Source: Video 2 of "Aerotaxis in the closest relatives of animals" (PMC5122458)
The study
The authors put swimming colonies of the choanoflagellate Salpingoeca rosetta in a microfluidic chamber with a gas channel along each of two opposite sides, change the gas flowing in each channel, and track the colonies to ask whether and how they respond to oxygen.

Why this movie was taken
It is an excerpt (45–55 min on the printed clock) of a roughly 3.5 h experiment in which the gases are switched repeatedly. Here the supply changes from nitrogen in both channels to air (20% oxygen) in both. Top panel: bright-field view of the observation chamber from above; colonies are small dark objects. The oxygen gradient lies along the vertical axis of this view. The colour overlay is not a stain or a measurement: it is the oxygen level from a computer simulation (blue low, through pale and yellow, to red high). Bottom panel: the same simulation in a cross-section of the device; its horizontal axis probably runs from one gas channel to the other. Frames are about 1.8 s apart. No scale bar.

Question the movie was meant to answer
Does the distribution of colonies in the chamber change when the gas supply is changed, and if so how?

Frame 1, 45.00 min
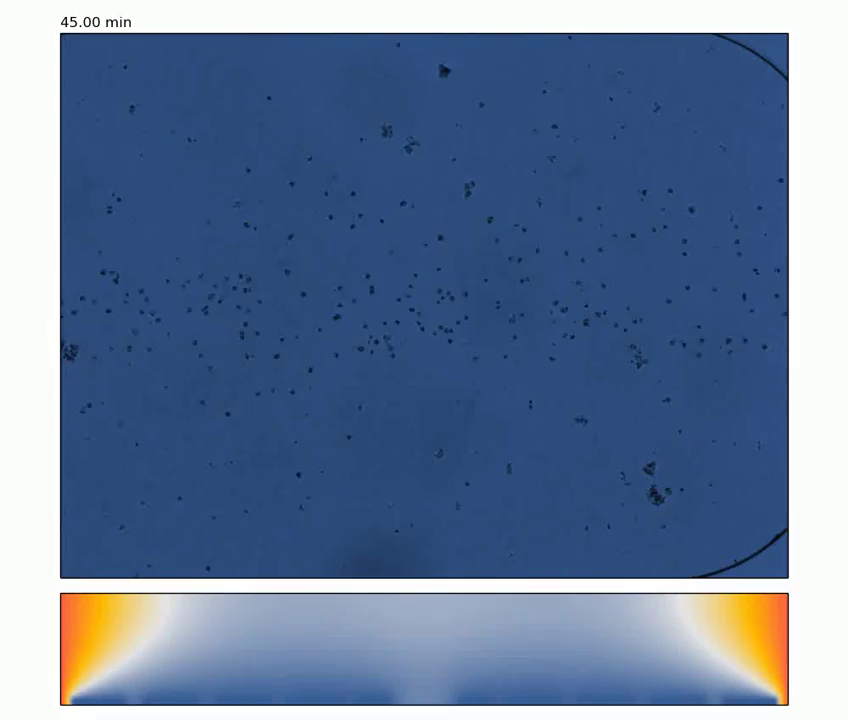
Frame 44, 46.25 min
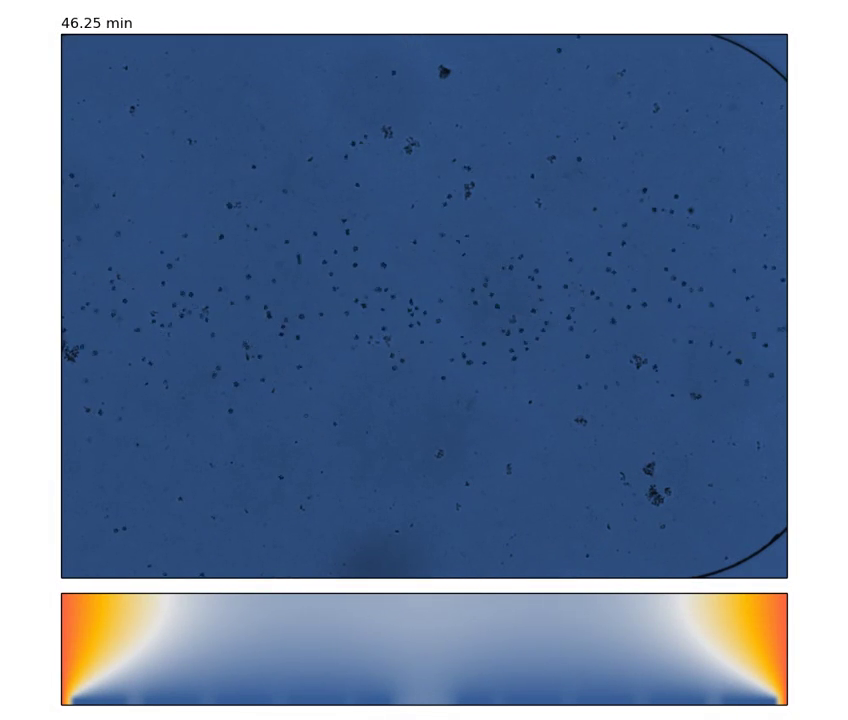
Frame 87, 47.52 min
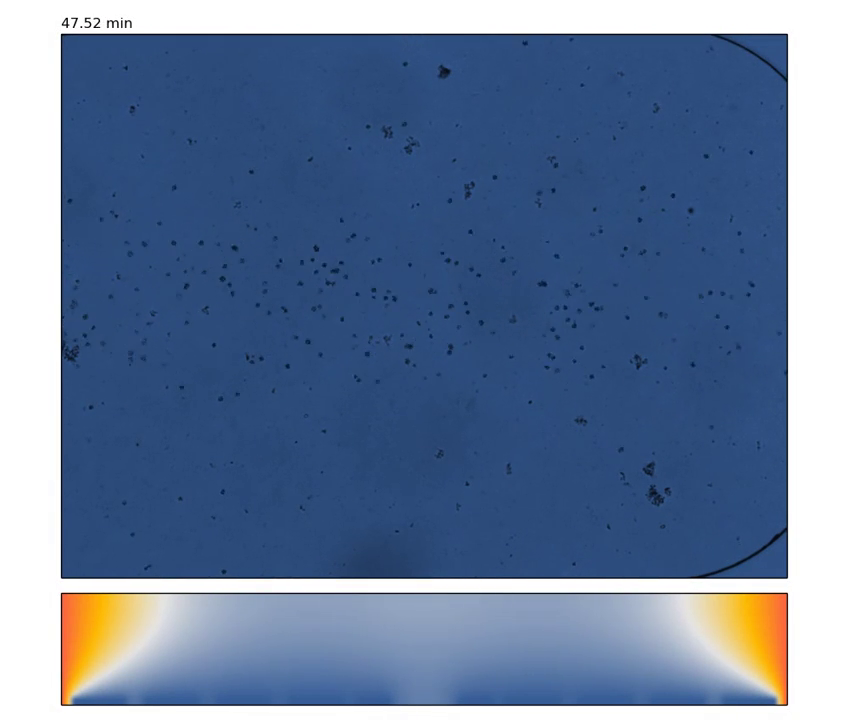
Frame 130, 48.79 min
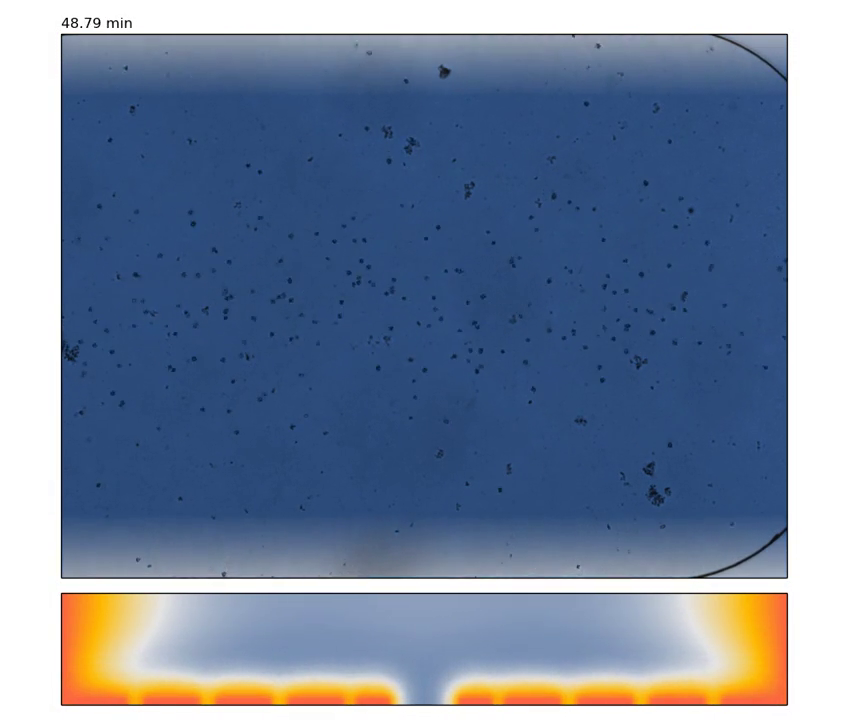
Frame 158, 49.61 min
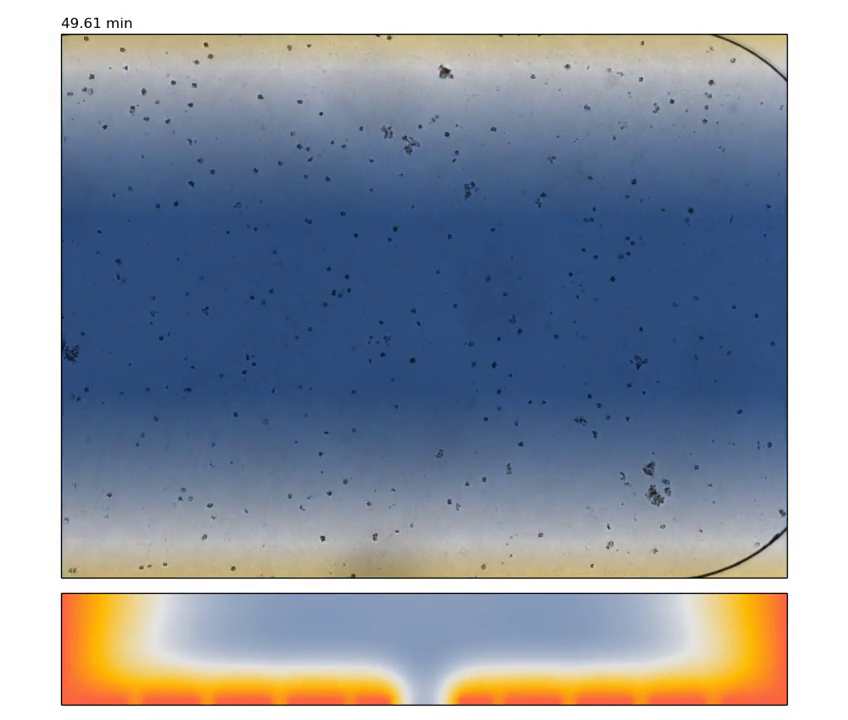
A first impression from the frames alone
Colonies hold a midline band where the displayed oxygen is at its lowest level everywhere. Frames show actively swimming colonies exchanging places while about four in five stay in the middle third, and strays on both flanks drift back at about a fifth of swimming pace. The modelled cross-section has only a faint residual oxygen column between the channels, and the overlay cannot resolve a peak. Inference: colonies can steer on a very small oxygen difference when background oxygen is low, which would suit detection of relative rather than absolute differences. A self-generated cue, or avoidance of the stripped sides, could give the same band.

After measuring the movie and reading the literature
Colonies gather mid-chamber where trace oxygen remains
With nitrogen on both sides, swimming choanoflagellate colonies hold a band along the middle of the chamber, where a little oxygen should remain; the authors had already reported this and used it to argue that the colonies sense relative oxygen differences.

When nitrogen flows on both sides, the colonies hold a midline band, and it is not an imaging effect. In 107 of 107 frames before the effect of air, more than 70% of moving detections lie in the middle third (mean 82%, about 197 per frame); in 90 of 90 late frames in air fewer than a third do. Immobile debris is split 37/36/37 between thirds. This is one experiment; a second is plotted in the paper's supplement. One detail fails: strays do not measurably drift back at a fifth of swimming pace. I find 0.2-1.4 µm/s with large errors, and with looser linking the tracks run backwards also lead inward.

The cause was not tested in the movie. Oxygen is simulated, and there are no beads, no unequal low-oxygen feed and no pH or CO2 control. The flat blue overlay is a display limit: its colour bar starts at 5%. The cross-section, drawn from 0 to 20%, shows a midline residue, and Fig 6c puts oxygen near 1.7% at y = -250 µm just before the switch. My own diffusion model, with a gap to the gas channels that agrees with Fig 2, shows centre and wall falling together, so the relative slope survives while the absolute slope fades.

Attraction to residual oxygen, sensed roughly as a relative difference, is the simplest explanation. Video 1, with one-sided oxygen, shows colonies following the oxygen-rich wall and no frame of 341 with a band as concentrated at the midline. Crowding would deplete oxygen at the midline rather than enrich it, and a more dilute culture makes a similar band.

All of this is in the source paper. Its text cites Video 2 for accumulation at residual oxygen, reports persistence to 90 min at an estimated <0.2%, and makes this its main argument for logarithmic sensing. Fig 3c plots the band; the supplement shows a linear model losing it and a log model keeping it. Log sensing of oxygen is also known in Bacillus subtilis. Literal steering is disfavoured by the turning angles in Fig 5, though those come from gas swaps and not from the band.

One loose end remains. The band is taller than the paper's fit in 5 of 5 time blocks. The flanks are less clear: steeper than the fit allows below the midline in 5 of 5 blocks, above it in 3 of 5. A global fitted diffusivity or an imperfect simulated profile could explain this, and my dispersal measurement was inconclusive. I score the finding low.

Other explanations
(1) Self-generated cue or mutual attraction, about 7%. Against: oxygen use by a crowd makes a minimum at the midline; a culture at 2.5-fold lower concentration makes a similar band for about 90 min; the band disperses within 1-2 min of modelled air arrival. For: consumption is neglected and could matter below 0.2% oxygen.
(2) Avoidance of stripped sides: in this field the same as attraction to the centre; not separable here.
(3) Another gas-linked cue such as pH/CO2, about 5%. Untested and not excluded.
(4) Flow, trapping or optical artefact, about 1%. Against: debris evenly spread, band vanishes with the gas switch while counts hold.
(5) Slower swimming in low oxygen, about 2% as sole cause. Against: the paper's mean speed barely changes; tracked speed in the band 11.5-11.6 µm/s, in air 9.5-9.8 (linking is biased by crowding). For: sideways spread at 14 s is smaller in the band than in later air, but the oxygen-rich wall crowds in Video 1 are intermediate.

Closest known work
Nearest: PMC5122458 (opened), the source paper: same movie, observation and inference of relative sensing; it differs in favouring stochastic navigation over steering. Nothing in the main finding is left as new. What it does not discuss is the band being tighter than its fit.
PMC5516866 (opened, two passages): Bacillus subtilis follows the log oxygen gradient over 131 nmol/l-196 µmol/l; same principle, a bacterium, imposed stable gradients.
PMC8378850 (opened, passages only): Dictyostelium aerotaxis at low oxygen, self-generated and imposed gradients; crawling amoeba, outward ring.
PMC7616083 (opened, passages only): S. rosetta colony random walks; my search words found nothing on aerotaxis.
PMC10307954 (not opened, abstract only): Dictyostelium aerotaxis below 2% oxygen.

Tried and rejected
First crop cut the top rows and included the frame line; corrected. Linking-free displacement statistics gave negative variances and self-fractions above 1; discarded. Tracked sideways spread at 14 s: band 5297-5667, later air 7488-8100, Video 1 6029-6657 µm2; simulated swimmers show a bias from crowding and linking, so no low-oxygen effect is claimed. My earlier statement that both flanks are too steep for the fit was narrowed: floor-subtracted values were 137 and 79 µm, but raw block values exceed 166 µm on the upper flank in 2 of 5 blocks. The backward-track test weakens the first reader's return drift. Searches found no follow-up on this band.

